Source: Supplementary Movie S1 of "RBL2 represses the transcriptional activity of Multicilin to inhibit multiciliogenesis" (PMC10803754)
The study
The authors ask how co-factors, in particular the retinoblastoma-family protein RBL2, affect the ability of the transcriptional regulator Multicilin to make cells multiciliated. They use mouse embryonic fibroblasts and primary human bronchial epithelial cells (HBECs), the latter grown either at an air-liquid interface or submerged in medium.

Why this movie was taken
It goes with experiments on submerged HBECs carrying an shRNA against RBL2 and a doxycycline-inducible FLAG-Multicilin, induced for 4 days in those experiments. The movie shows live cells with both RBL2 knockdown and Multicilin overexpression. It is a single greyscale panel, apparently transmitted light, with no visible fluorescent marker, label, clock or scale bar; no control is shown alongside. There are 400 frames of 480 x 482 pixels. The paper's cilia recordings used a 60x water-immersion objective and a high-speed camera; that this movie was taken the same way is likely but not stated. Frame rate and pixel size are not given.

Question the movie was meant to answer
Is there any ciliary movement in these submerged cells, and if so, where in the field and of what kind?

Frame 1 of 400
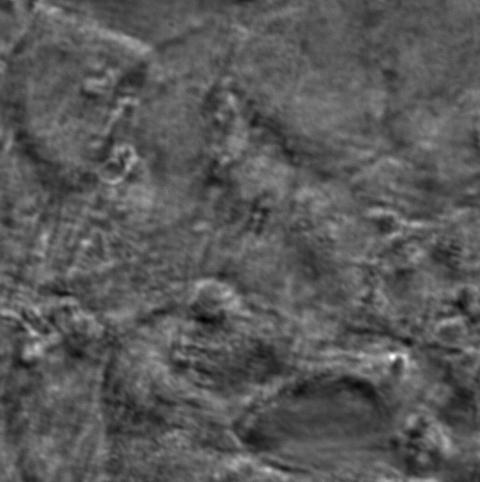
These are human bronchial epithelial cells kept under medium, a condition that normally holds back multiciliated differentiation; airway basal cells usually build cilia after exposure to air. From other work, Multicilin has no DNA-binding domain of its own and acts through E2F4 or E2F5 with DP1, switching on the genes for centriole amplification and, with FOXJ1, for motile axonemes. The many new centrioles dock at the apical membrane as basal bodies, and each grows a cilium whose dynein arms slide microtubule doublets to make it beat, typically around 10 times per second or faster when warm. RBL2 binds the same E2Fs and represses their targets, so its loss could plausibly free them for Multicilin. The movie asks whether the resulting cells can go all the way to working cilia.

At the start, the cells form a crowded, uneven layer, with a ridge-like border probably marking a cell edge, refractile granules or vesicles clustered within or on the cells, and a smooth, oval region low in the field that could be a nucleus, a vacuole or a gap. Fine striations and short dark streaks could be cilia, but also membrane folds or cytoskeletal bundles. Only repeated, local bending in later frames would identify beating cilia; this still image cannot.

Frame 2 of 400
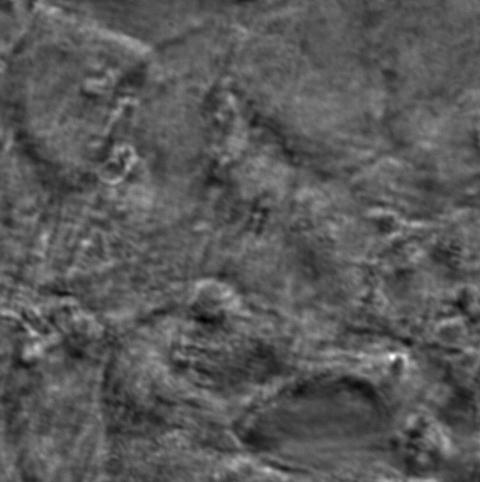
The cells do not visibly change over this single frame step. The streaks near the junction-like meeting of cell borders, the parallel dark striations next to it, the granules and the oval region all keep their shape and position, and any differences are no larger than flicker.

This does not argue against beating. The frame rate is not given, but if the camera ran at a hundred or more frames per second, as is common for cilia recordings, a cilium beating at about 10 Hz would need ten or more frames per cycle and might bend only slightly between neighbours. Cilia could also be paused or out of focus, or these streaks may not be cilia at all.

The still cell bodies do give a useful baseline: with no drift of the layer here, a structure that later swings back and forth while its surroundings hold still would be moving on its own, as a dynein-driven axoneme would.

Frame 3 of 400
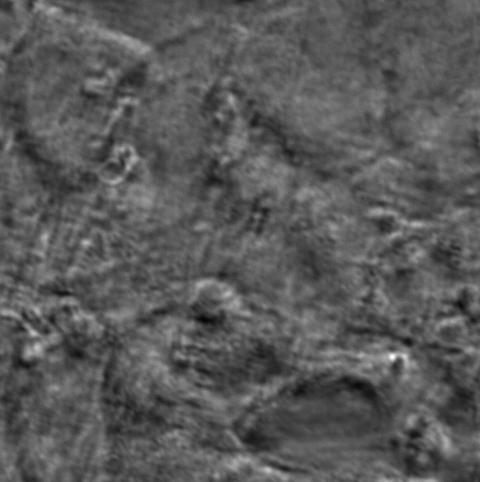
The cells hold still almost everywhere, but one small fine-textured patch, lying between the short dark streaks in mid-layer and the dark-centred vesicle, has begun to change. Its small light and dark marks have shifted very slightly since the start, by a little more than the flicker elsewhere, while the streaks beside it have not. The fine striations between the ring-shaped vesicle and the domed, refractile body keep their spacing and direction, and none bends relative to its neighbours.

A change this small could be the first part of a ciliary stroke recorded at high speed, or organelles shifting in one cell, and three frames cannot tell these apart. The larger granules and vesicles are still. Free particles in medium would normally jitter by Brownian motion, so these are probably held in crowded cytoplasm or attached to the cells, although a very short frame interval would also hide jitter. The striations could be cilia lying flat, but fixed membrane folds or actin bundles would look the same so far.

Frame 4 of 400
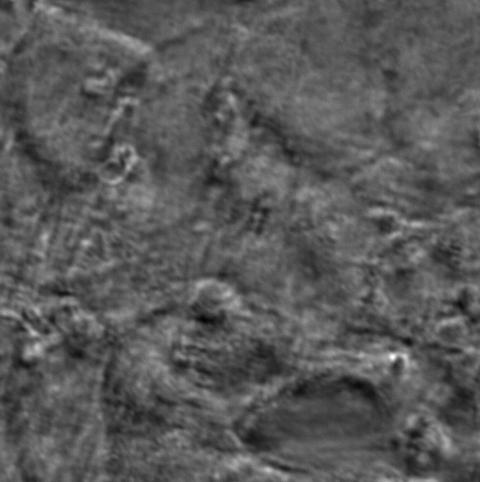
The fine-textured patch between the short dark streaks and the dark-centred vesicle keeps changing in the direction it began, while the cells around it hold still. Its marks have moved a little further than a frame ago, as a smooth, continuing movement would make them, although the shift is still too small to show what is moving. Beside the meeting point of the cell borders, the paired dark streaks and the bright, thread-like structure keep their angle, length and spacing, and the striations near the domed body stay in register.

Four frames show no complete stroke, but the time they span is unknown and could be only a small part of a beat cycle. If dynein is driving the patch, its marks should swing out and return repeatedly while the neighbouring borders stay put; drifting organelles should wander without a rhythm. The streaks and thread beside the border could be a small tuft of cilia, but so far they behave like membrane folds or retraction fibres, which would stay fixed or creep slowly with the cell.

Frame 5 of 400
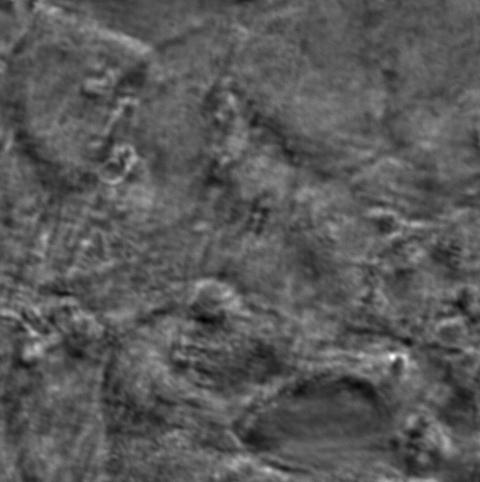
Part of one cell surface is now clearly moving while the rest of the layer is not. The marks in the fine-textured patch between the short dark streaks and the dark-centred vesicle have shifted further at each frame, and by now differ from the start more than any other part of the layer I compared. The streaks, the striations below the ring-shaped vesicle, the domed body and the border meeting point keep their form.

Steady, one-directional growth of the change argues against flicker, and its confinement argues against drift of the culture or focus. Several small marks move together across the patch, which would suit a group of cilia early in a stroke, recorded fast enough that each frame holds only a small part of the beat. In airway cells at 8-25 Hz (PMC7312665), a camera running at hundreds of frames per second would spread one cycle over tens of frames. Organelles streaming in one cell remain possible until a return movement is seen. Outside the patch, the stillness says little about sparse, slow or immature cilia.

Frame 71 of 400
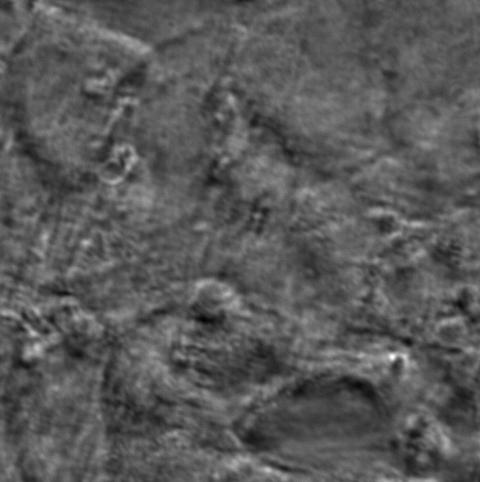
One small area of the epithelium, probably the apical surface of a single cell, is beating. In the fine-textured patch between the short dark streaks and the dark-centred vesicle, slender line-like marks sweep out and back. At the margin facing away from the domed body, one mark swung outward until about frame 19, came back by about frame 45, and is now nearing the end of a second outward swing. On the side facing the domed body, another moved inward and is now moving out again. Each travels about a quarter of the patch's width.

A smooth reversal within some 55 frames is what dynein-driven cilia would produce; cargo carried along a microtubule would have little reason to retrace its path like this. The cell borders, domed body, ring-shaped vesicle and smooth oval region stay fixed, so neither migration nor contraction explains it. The large granules have barely shifted, and the striations below the domed body and the bright thread keep their shape, so those look more like folds or fibres. One full swing does not yet establish a rhythm.

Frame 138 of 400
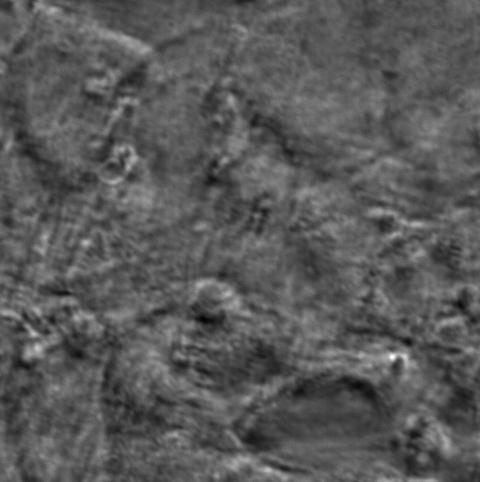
The patch keeps beating, and its strokes now repeat. The mark at the margin facing away from the domed body reached its outer limit again at about frames 74 and 125, after about 19 earlier, so it cycles roughly every 50 to 55 frames. The mark on the side facing the domed body turned at about frames 78 and 136, a similar but not identical rhythm. Repeated swings over the same short path are strong evidence for motile cilia, which means that at least one submerged cell has built axonemes with working dynein.

The marks do not turn together, and the patch as a whole never quite returns to an earlier pattern, so its cilia are probably beating out of step with one another. Basal bodies that have docked but not yet aligned could cause this.

The cell borders, domed body and oval region have not moved, and the bright thread and the striations below the domed body keep their shape. Elsewhere, a few granules have shifted position once or crept slowly, as organelles or attached particles would, without any back-and-forth rhythm.

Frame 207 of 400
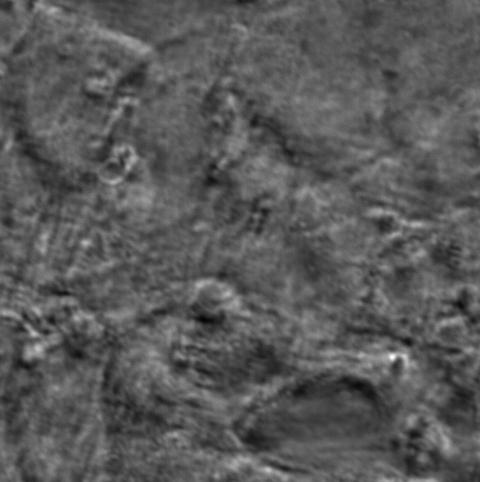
The cilia on the patch go on beating at an unchanged pace. The mark facing away from the domed body completed another outward swing at about frame 184 and is now at the inner end of its path; the one facing the domed body turned inward at about frame 160 and outward again at about 196. The branching, brighter pattern in the patch at this moment is one phase of the beat, in which several shafts or their out-of-focus images happen to line up; a similar form passed through the patch near frames 150 to 170 and dissolved again.

The neighbouring streaks and borders stay in place, which rules out focus drift as the source. Granules elsewhere have also rearranged by now, most clearly in the granule column beside the pale, elongated region, so this patch is not the only thing moving. The two motions differ in kind: the granules creep or step slowly and do not return on a beat, whereas the patch changes quickly and cyclically. That contrast fits cilia outside the cell surface and organelles within the cytoplasm.

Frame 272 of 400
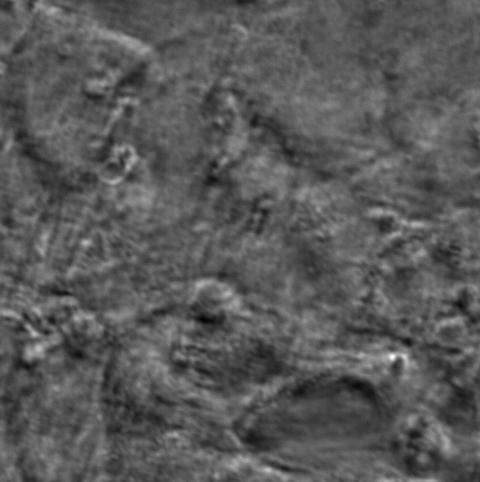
The patch is still beating and its neighbours still are not. The mark facing away from the domed body reached its outer limit at about frame 236, swung in, and is now on its way out again; the one facing the domed body swung inward and is nearing its outer limit once more, this time after a longer cycle of about 80 frames. With one mark repeating every 50 to 60 frames and another varying, the cilia keep drifting in and out of step, so they are not locked into a shared metachronal wave here.

The fine oblique lines crossing the patch now are probably cilium shafts lying near the focal plane, seen from above, and the bright point may be where shafts overlap or a tip is in focus. They sweep on within a few frames. Poorly coordinated strokes would move fluid less efficiently than aligned ones.

Granules in the column and near the dark-centred vesicle have shifted again in slow or single steps, with no matching rhythm, so any other ciliated surface in this field must be quiet or out of focus.

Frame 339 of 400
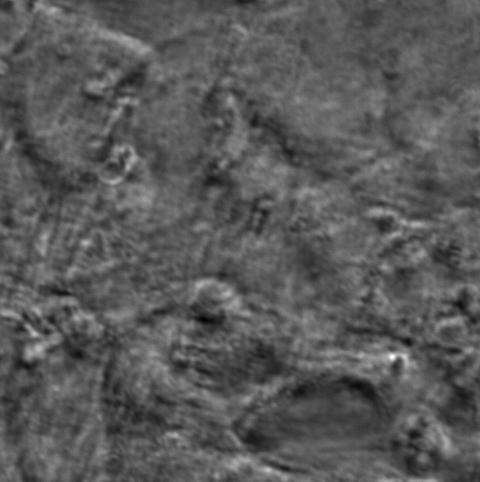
The cilia of the patch continue beating at a steady vigour, so the softer, mottled texture they present now is another moment in the cycle and not a loss of motion. The mark facing away from the domed body turned at about frame 293, went in and is moving out again; the one facing the domed body turned inward at about frame 300 and is moving out. The speed of change within the patch is the same as at the start, as expected if ATP supply and dynein activity hold up through the recording.

In the granule column alongside the pale, elongated region, a small bright granule now stands out where the marks were more tangled. It has arrived there gradually and has not swung back, which suits an organelle creeping through the cytoplasm or into focus. The ring-shaped vesicle and cell borders hold still, and the short dark streaks stay in place, although a small granule at their end has shifted. The motile surface is therefore confined to one patch, while slow granule movement is scattered widely.

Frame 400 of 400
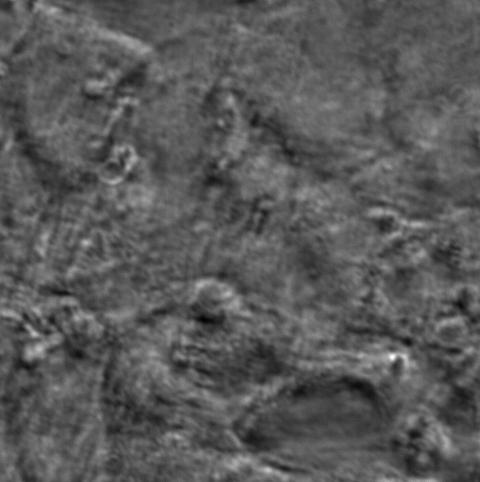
The patch is still beating as the movie ends, on an otherwise stationary epithelium. The mark facing away from the domed body made its seventh outward swing at about frame 355 and the one facing the domed body turned at about frame 350, and each has since swung inward. Over the whole recording the first cycled about every 56 frames and the second about every 60 to 80, with no fading. Sustained, repeated reversal in a fixed place is hard to explain by drifting organelles or membrane ruffles, so I read this as a multiciliated cell with motile but poorly synchronised cilia.

The scattered changes elsewhere are different. A compact dark mark in the smoother cell area has faded, a small body beyond the granule column has changed form, and granules in the column have shifted again, all slowly or in single steps, as organelles or surface particles moving through focus would. The borders, ring-shaped vesicle and oval region stay fixed. Without a control, the movie shows that a submerged cell in this culture can beat its cilia, but not that RBL2 loss or Multicilin caused it.

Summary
Multicilin has no DNA-binding motif and works through E2F4/5 and DP1 (PMC6098136) to switch on the genes for centriole amplification and motile axonemes. RBL2 represses E2F targets, so removing it could free this programme in submerged airway cells. If the programme finishes, dynein should make apical cilia bend and return many times a second.

One small patch, between the short dark streaks and the dark-centred vesicle, does this throughout the movie. Its change is already detectable by frames 3 to 5. Slender marks then swing out and back over about a quarter of the patch's width. One, at the margin facing away from the domed body, reached its outer limit near frames 19, 74, 125, 184, 236, 293 and 355; another, facing the domed body, turned near frames 78, 136, 196, 277 and 350. The pace did not fade. Around the patch the epithelium stayed in place: borders, domed body, ring-shaped vesicle and oval region held their positions. Scattered granules, including those in the granule column, crept or stepped slowly, mostly after about frame 80, without a beat-like rhythm.

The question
Yes, there is movement of a ciliary kind, in one patch covering about an eighth of the field's width, probably the apical surface of a single cell. It is a repeated back-and-forth sweep, with a cycle of about 50 to 60 frames at one margin and 60 to 80 at the other. The frame rate is not given; at the 350 to 500 frames per second used in other airway studies (PMC4518617, PMC7312665) this would be roughly 4 to 9 Hz, in or below the reported range of 8 to 25 Hz at 37 °C (PMC7312665). The cilia do not turn together. No other site in the field shows this rhythm, although quiet or out-of-focus cilia cannot be excluded. Dynein is inferred from the motion, and without a control the movie cannot show dependence on RBL2 or Multicilin.

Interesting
First, only one patch beats in a crowded field. Perhaps only this cell had enough Multicilin, or enough RBL2 loss, to complete ciliogenesis within the induction; confidence is low. Staining the same field for FLAG, RBL2, acetylated tubulin and a dynein arm protein such as DNAH5 would test this, beside cells with Multicilin alone and RBL2 knockdown alone. Dynein inhibition should stop the sweep.

Second, neighbouring cilia beat at different, drifting rhythms. Basal bodies that have not yet aligned, as in a newly ciliated cell without directed flow, could explain this; confidence is moderate for the lack of synchrony and low for its cause. Imaging basal-foot orientation, and filming on later days, would show whether coordination develops.

Third, the faint ripple in the granule column repeats about every 3.5 frames, but every part of the field shares it with equal size, so it is instrument vibration and not cilia tugging on the surface; confidence is high. The striations below the domed body and the bright thread stay still throughout. They are probably folds or actin bundles, although immotile cilia would look the same; confidence is low, and the staining above would decide.

